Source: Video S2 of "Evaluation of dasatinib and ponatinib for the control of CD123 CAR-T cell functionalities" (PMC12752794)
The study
The authors co-culture human T cells carrying a chimeric antigen receptor against CD123 (CAR123) with CD123-positive leukemia or endothelial cells, and test how tyrosine kinase inhibitors affect what the CAR-T cells do.

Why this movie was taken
It is part of a real-time cytotoxicity assay in an Incucyte S3. The targets are CAL-1 cells, a human blastic plasmacytoid dendritic cell neoplasm line, mixed 1:1 with CAR123 in conditioned medium from an earlier CAR123/CAL-1 co-culture, with 50 nM dasatinib. CAL-1 cells are prelabelled with CellTracker Deep Red (red); Cytotox Green in the medium stains dead cells (green); red and green overlap looks yellow. CAR123 cells are not given the red dye. Single panel, 10x, one scan every 2 h for 48 h; clock at lower right. Field 1.75 x 1.29 mm, scale bar 400 µm.

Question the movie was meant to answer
What happens over time to CAL-1 cells cultured with CAR123 in the presence of 50 nM dasatinib: do they die, when, and how are they arranged?

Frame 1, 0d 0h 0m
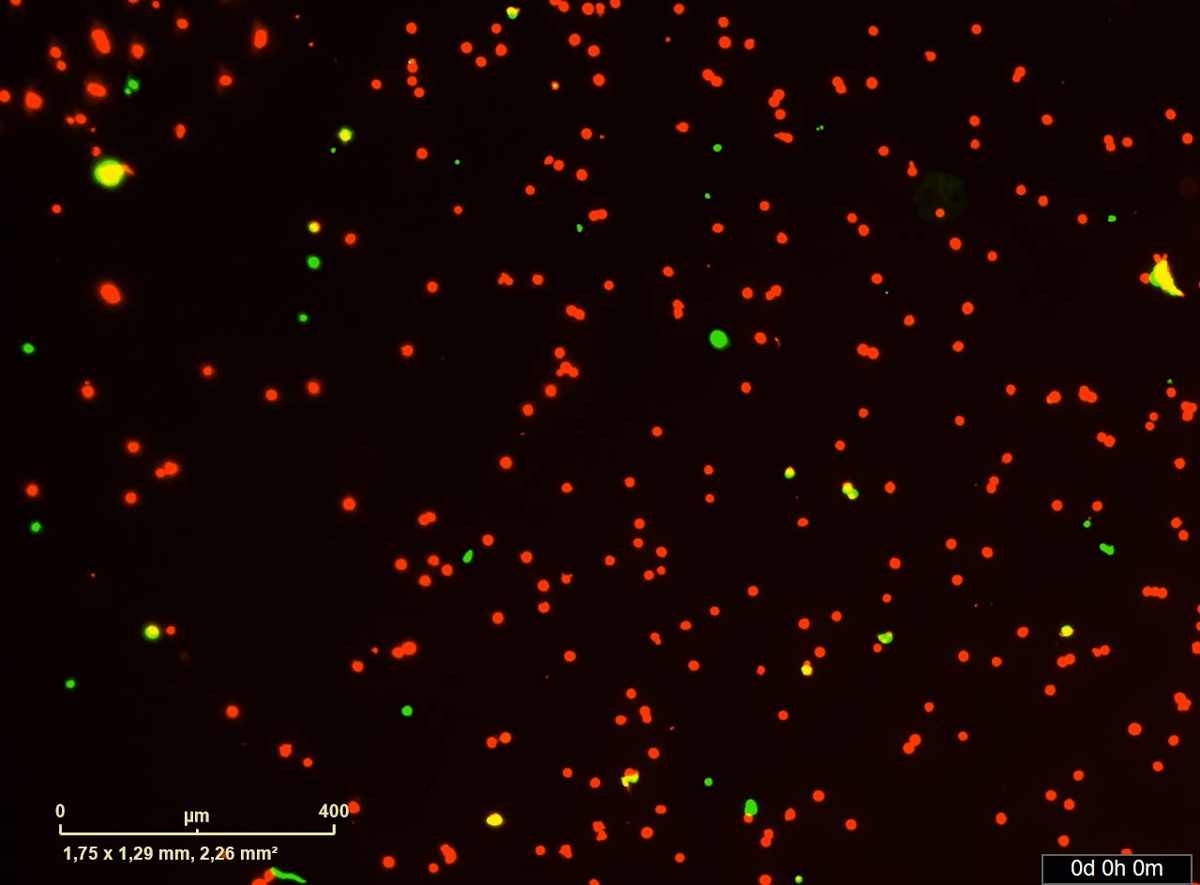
The system is a contest between two blood cell types. CAL-1 cells, leukemic relatives of plasmacytoid dendritic cells, display CD123, the IL-3 receptor alpha chain; CAR123 T cells bind it through their receptor. Normally, binding leads the Src-family kinase Lck to phosphorylate the CAR's signalling tails, and the T cell then releases perforin and granzymes, secretes cytokines and proliferates. In other CAR-T work dasatinib blocked phosphorylation of Lck, CD3 zeta and ZAP70, and function returned once the drug was removed (PMC6833279). The experiment asks whether 50 nM is enough to protect the targets, even in conditioned medium that probably carries cytokines from earlier killing.

At this first scan the CAL-1 population is largely intact. Roughly nine in ten CellTracker-labelled cells are round, exclude Cytotox Green and lie singly or in pairs and small groups, as expected of freshly seeded suspension cells. The rest already take up Cytotox Green, so their membranes have failed, probably from handling, since CAR killing has had little time. Two clumps of dead labelled material, about 55 and 70 µm long, are present from the start, so later large bodies are not all products of the co-culture. Cytotox-only bodies could be dead T cells, dead CAL-1 that lost their dye, or debris. Live CAR123 cells carry no label, so their contacts with targets cannot be seen directly.

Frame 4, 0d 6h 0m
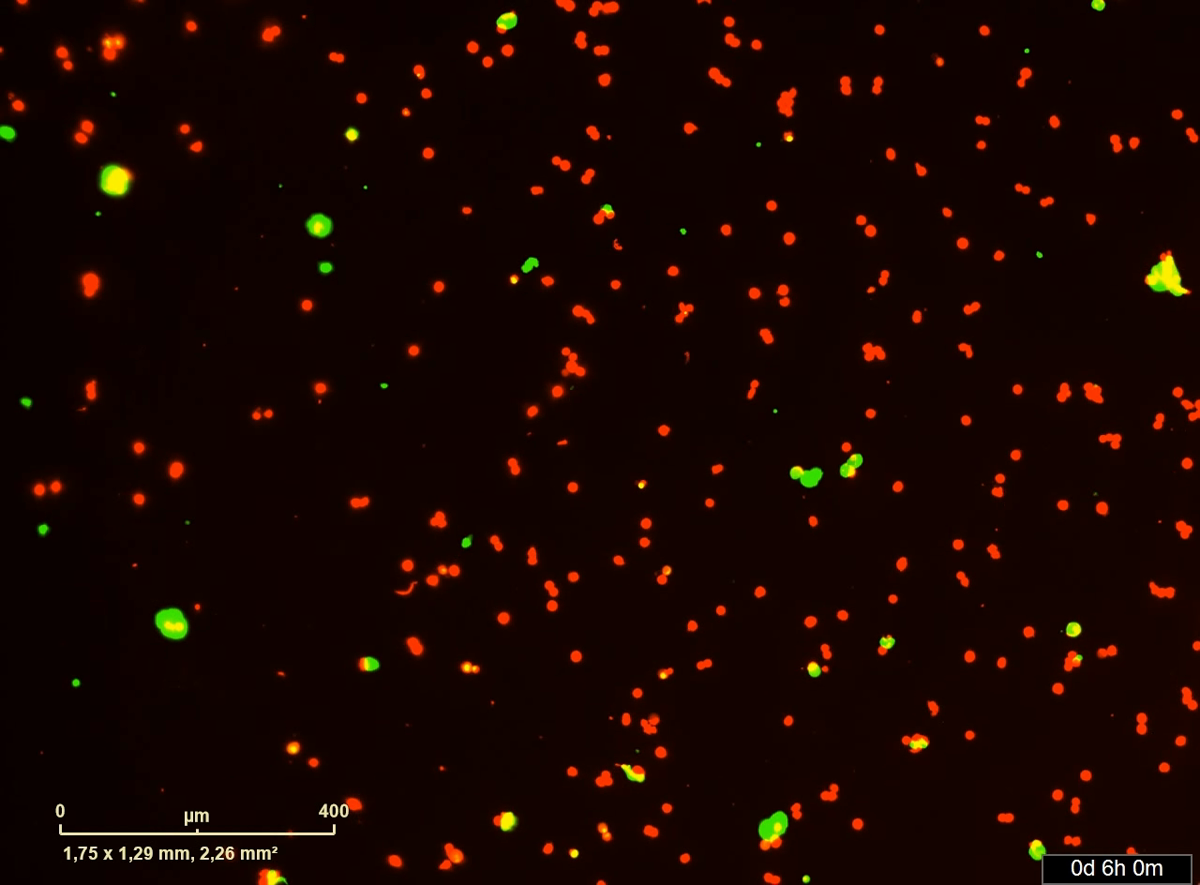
Most CAL-1 cells get through the first six hours alive, although the share that is Cytotox-positive rises from about 8% to 14%. The new positives lie alone or within small groups, so membrane failure is scattered rather than a wave. Partial restraint of CAR signalling by dasatinib would fit, but some residual killing or spontaneous death could explain the losses, and six hours is early.

Several cells that were already dead acquire a much wider Cytotox-positive area around a labelled core, mostly by 2 h. Some then stay the same size, while one keeps widening to about 40-50 µm by 6 h, several cell diameters. Probably their chromatin decondensed and spilled through the failed membrane, or unlabelled dead cells stuck to them; these larger bodies therefore should not be counted as many new deaths.

Live CAL-1 cells now form more doublets and short chains. Some cells move next to a neighbour, while many single cells become pairs in place between scans, which is most simply division, though an unseen arrival is possible. No large new clusters have formed.

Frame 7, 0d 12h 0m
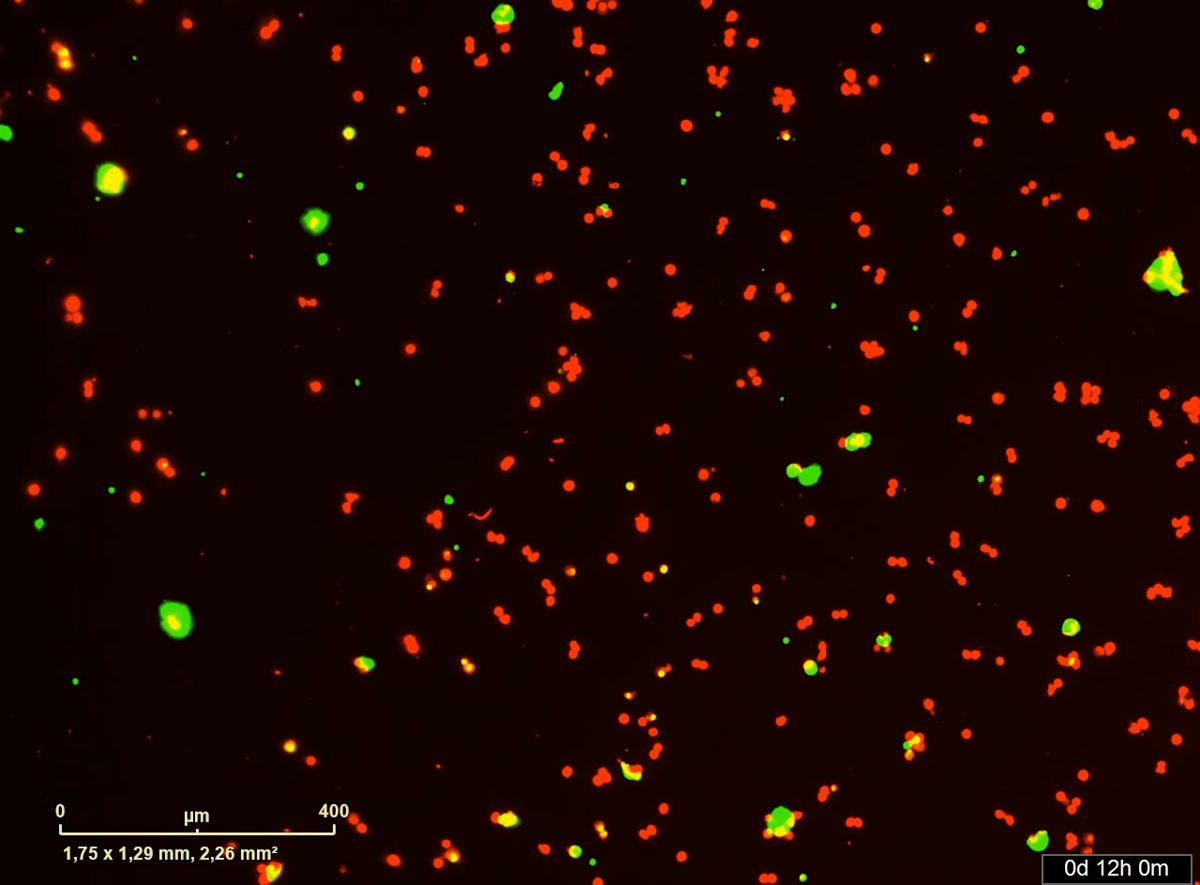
CAL-1 cells keep living and probably dividing alongside the CAR-T cells, and death stays gradual through 12 h. About five in six labelled cells still exclude Cytotox Green, and the number of these intact cells stands near 15-20% above the start, so any loss is for now outweighed by gain. No killing wave follows the quiet first six hours, consistent with restrained CAR signalling.

Several isolated cells turn into doublets in place; one gives two visibly smaller bodies that stay together, which strengthens division over chance arrival. Some groups tighten into rosettes of about four to six cells, probably through division, adhesion, or pulling by unseen T cells.

Scattered new losses appear as small, compact Cytotox-positive spots on or beside labelled cells, suggesting shrunken late-apoptotic cells or fragments; granzyme or spontaneous death could produce these. Most large dead bodies barely change.

One Cytotox-only body travels roughly 250 µm while the labelled cells around it mostly stay put. A dead cell cannot crawl. Other Cytotox-only bodies also change place far more often than intact cells do, so loosely attached dead material is probably being carried by small currents; an attached, unlabelled T cell dragging it remains possible, but T-cell motility cannot be read from it.

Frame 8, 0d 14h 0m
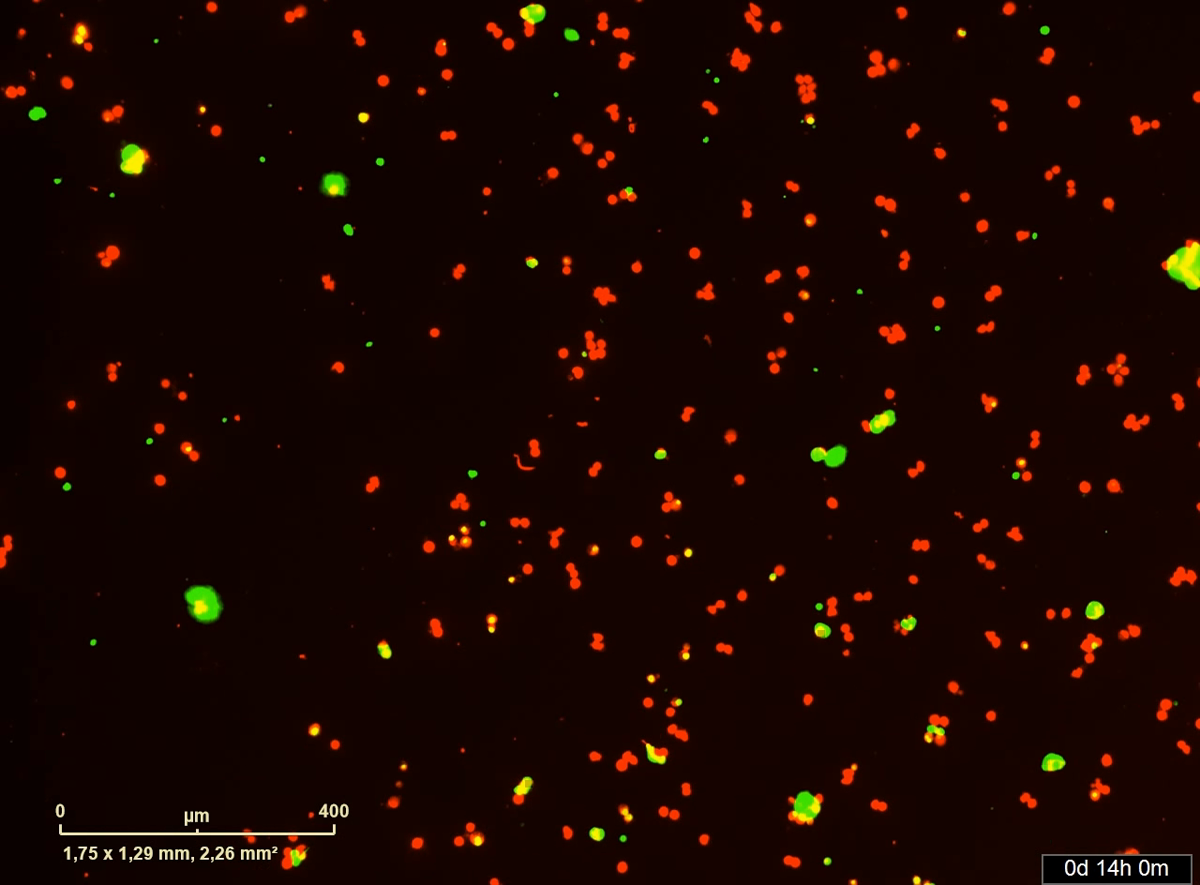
The balance shifts only slightly: most CAL-1 cells remain intact, about one in five labelled cells is now Cytotox-positive, and death continues without a killing wave at 14 h. A few labelled cells newly take up Cytotox Green. One is a single cell, while others lie within small groups, where their immediate neighbours still exclude the dye. Such cell-by-cell loss fits occasional granzyme delivery or spontaneous death. The pattern alone cannot say how strong CAR signalling is, because a companion CAL-1 co-culture, apparently without dasatinib, also loses cells one by one; it simply does so faster, with about two in five positive by this time. The slower rate here is what suggests restraint.

CAL-1 growth probably continues, since another isolated cell becomes a tight pair of smaller bodies in place. Groups also reorganise. A compact foursome opens into a cross around a faint Cytotox-positive spot, possibly because a dying cell or an unseen T cell lies between them. A doublet becomes a trio as a single cell about 50 µm away disappears, suggesting recruitment, and one member is now Cytotox-positive. The whole field shifts together, so only movement relative to neighbours counts. Large dead bodies remain stable, and no large new clusters form.

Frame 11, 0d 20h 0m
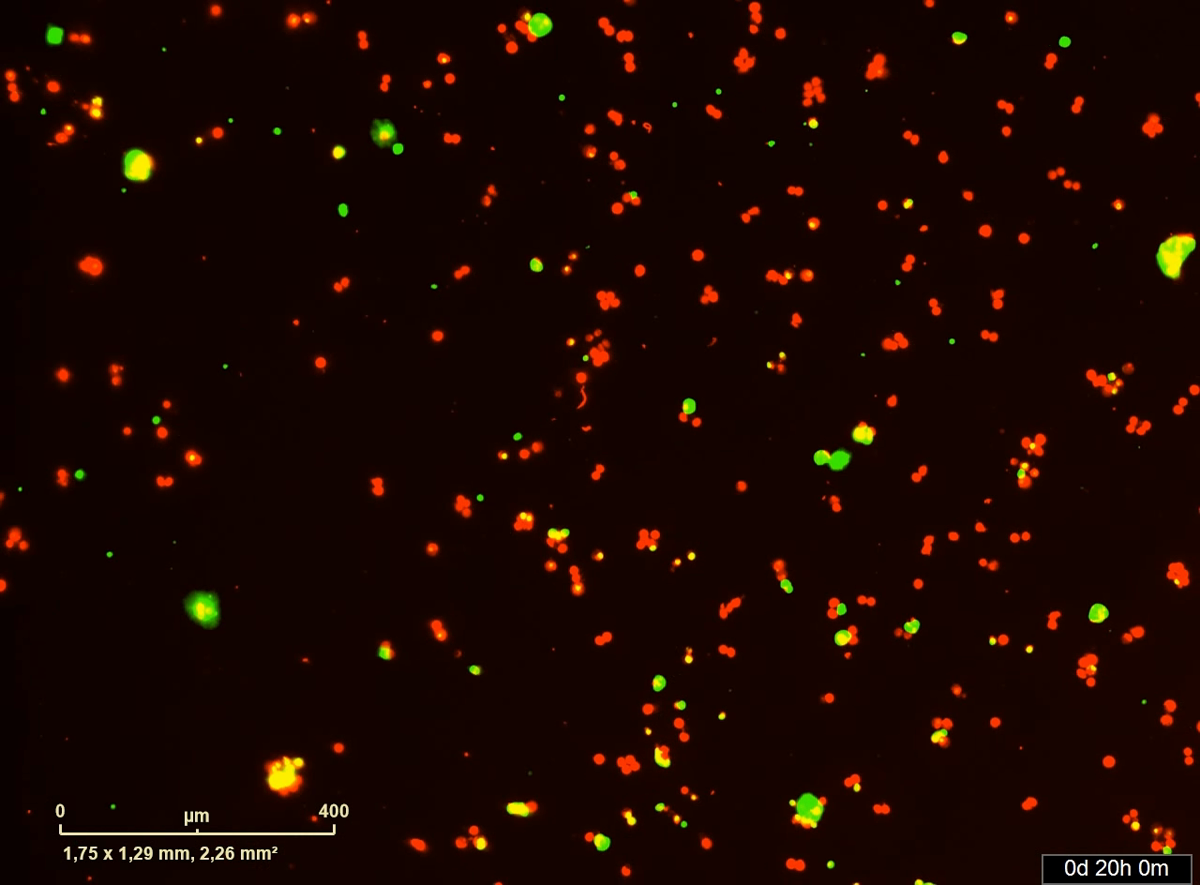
CAL-1 survival still dominates at 20 h, but death is becoming more concentrated inside mixed groups. About three quarters of labelled cells continue to exclude Cytotox Green, and their number is slipping from its 10-12 h peak, so losses now outpace division without any sudden wave. The foursome that had opened into a cross breaks up by 16 h into dimmer cells and small Cytotox-positive bodies, then lies against a neighbouring doublet. Another trio gains a first Cytotox-positive body by 18 h and a second by 20 h. Such stepwise loss within a group would fit an unseen T cell killing neighbours one after another, through CAR signalling that 50 nM dasatinib incompletely blocks, although shared stress could also do it.

Groups also gather: two small clusters holding dead cells come together, probably recruiting a nearby pair. Besides the dead clumps present since the start, the first large mobile cluster, about 60 µm across and mixing dye-retaining and Cytotox-positive cells, emerges at the field edge by 16 h, then shifts roughly 80 µm and next about 160 µm between scans. It may have come from outside the field. Motile T cells could be pulling it, but drift is possible.

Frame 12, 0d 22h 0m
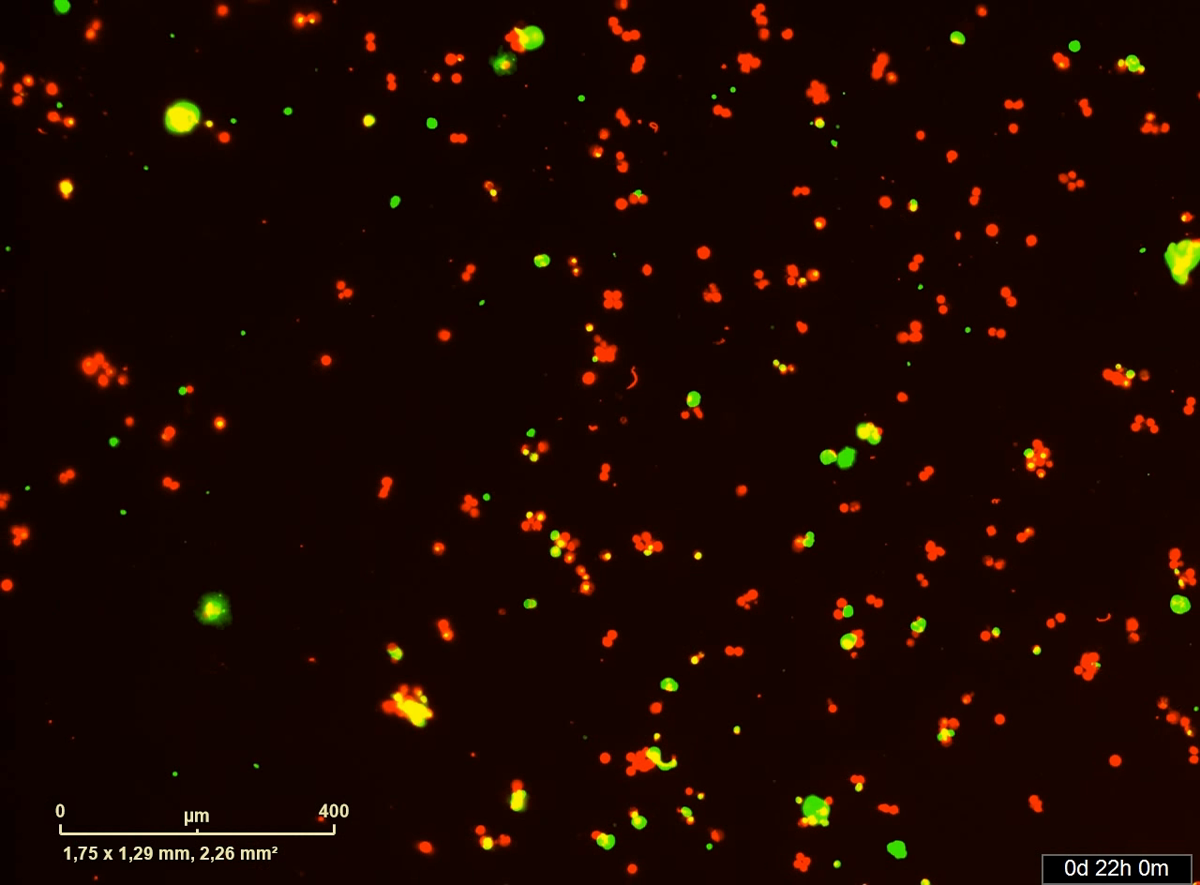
CAL-1 survivors are still the majority at 22 h, but they are shrinking in number and increasingly held in mixed clusters. About seven in ten labelled cells exclude Cytotox Green; countable intact cells are back near their starting number after the earlier rise, through death and through gathering into groups, with no killing wave. An elongated group containing dead cells contracts into a compact rosette, and a group of intact cells merges with a neighbouring dead body. One trio now contains two Cytotox-positive bodies instead of one, continuing the stepwise loss within groups. Adhesion or unseen T cells bridging targets could drive this gathering.

The large mixed cluster loosens and travels about 200 µm. A single cell near it disappears and may have been picked up. A large dead body far away is displaced by almost the same distance in the same direction, and several smaller dead bodies move that way too. Dead bodies have no motor, so shared fluid drift is likelier than T-cell dragging.

Drift does not explain everything: an intact clump seems to move roughly 150 µm differently and join nearby cells, leaving active pulling possible.

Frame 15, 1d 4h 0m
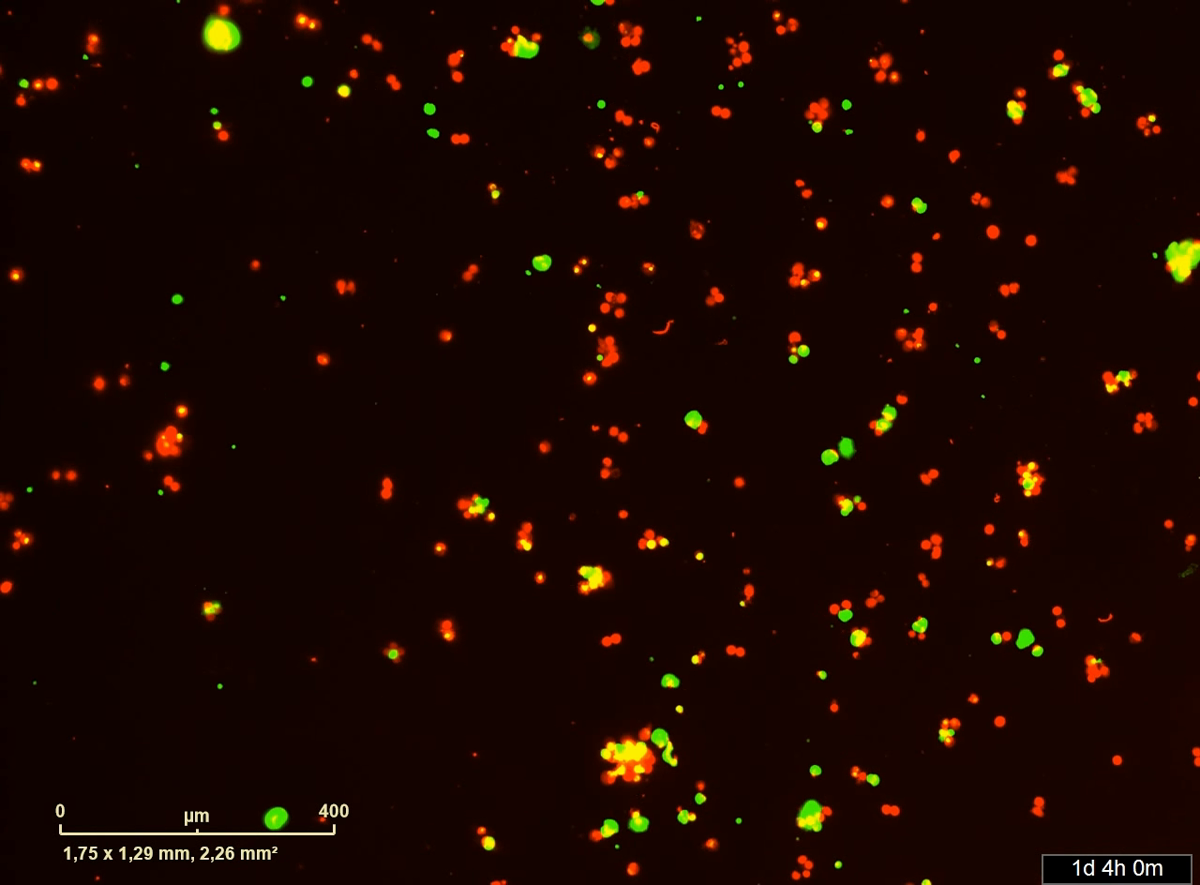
CAL-1 cells and dead bodies are consolidating into larger mixed clusters, while much of the labelled population still excludes Cytotox Green at 28 h. The mobile cluster disappears from its earlier site between 26 and 28 h, as the stationary, intact rosette becomes a mixed aggregate about 80-90 µm across. The cluster probably travelled roughly 300 µm and docked there; a nearby single cell and a dead-cell pair also vanish, perhaps recruited. This sudden Cytotox signal is therefore mostly imported death, not a killing burst. Similarly, a trio containing dead cells disappears by 26 h as an adjacent intact group gains Cytotox-positive bodies. Such mergers mean my earlier "stepwise killing" in groups may be partly redistribution.

Some local loss seems real: a stationary group goes from one clear Cytotox-positive cell to two, and a separate rosette gains several. Incompletely inhibited CAR signalling or spontaneous death could explain this. Adhesion, possibly through unseen T cells, probably holds the clusters together; drift may deliver the pieces.

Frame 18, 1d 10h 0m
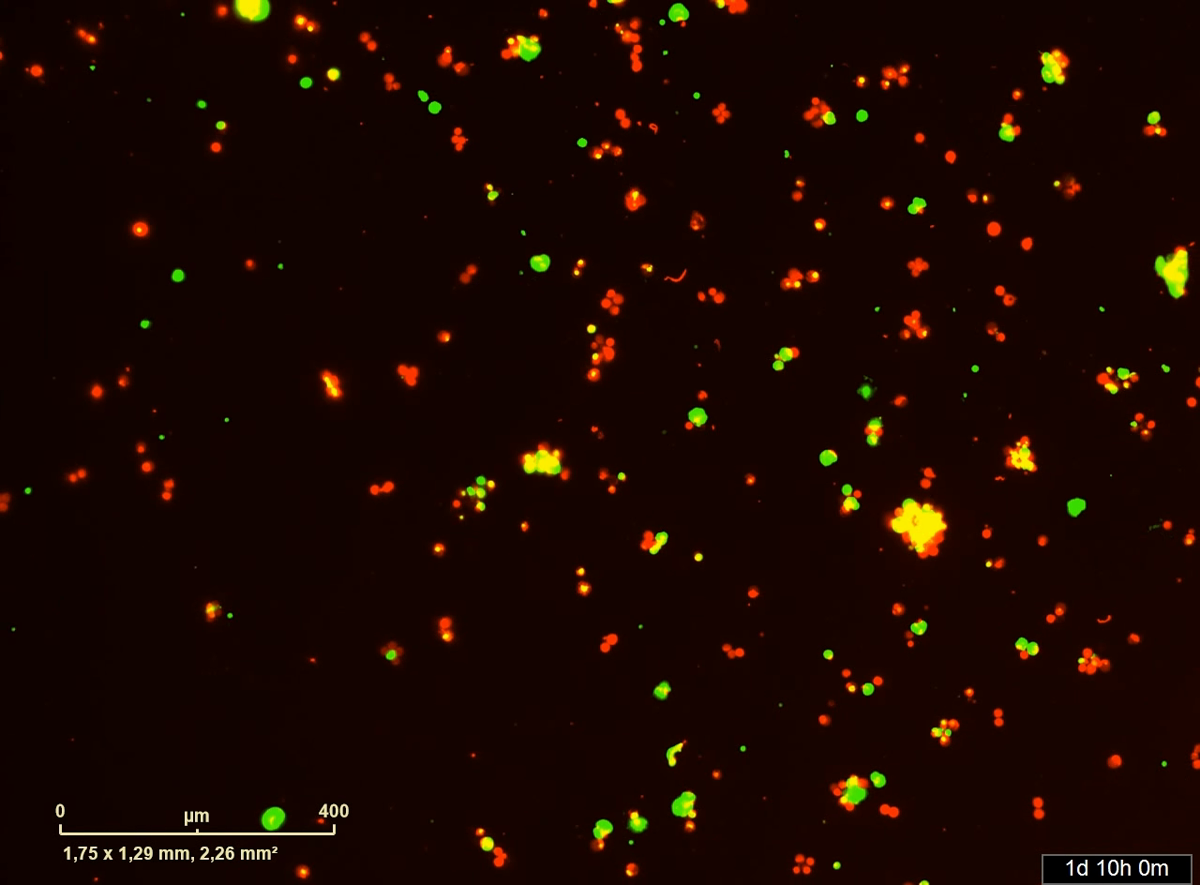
CAL-1 cells are losing ground on two fronts at 34 h: dispersed cells die or are gathered up faster than they divide, while dead cells concentrate in mobile, mixed clusters. About three in five labelled cells outside the large aggregates still exclude Cytotox Green, but these intact cells are now roughly 30% fewer than at the start. The largest aggregate leaves its site by 30 h and probably reappears about 400 µm away, where several small groups vanish as it arrives. It pauses until 32 h, then moves roughly 190 µm and apparently absorbs a trio. Its Cytotox-positive area fills out, but gathering, compaction and new killing cannot be separated.

Another mixed cluster picks up a neighbouring trio, leaves two labelled cells behind and travels a different way, while nearby small bodies barely move. Uniform drift therefore explains less than it did at 22 h. Unseen T cells could be pulling, although a lone dead body also moves about 200 µm, so local flow remains possible.

One stationary group gains Cytotox signal, suggesting real local death. Elsewhere, a dye-excluding pair becomes a foursome in place, consistent with division among the survivors under incomplete CAR activity.

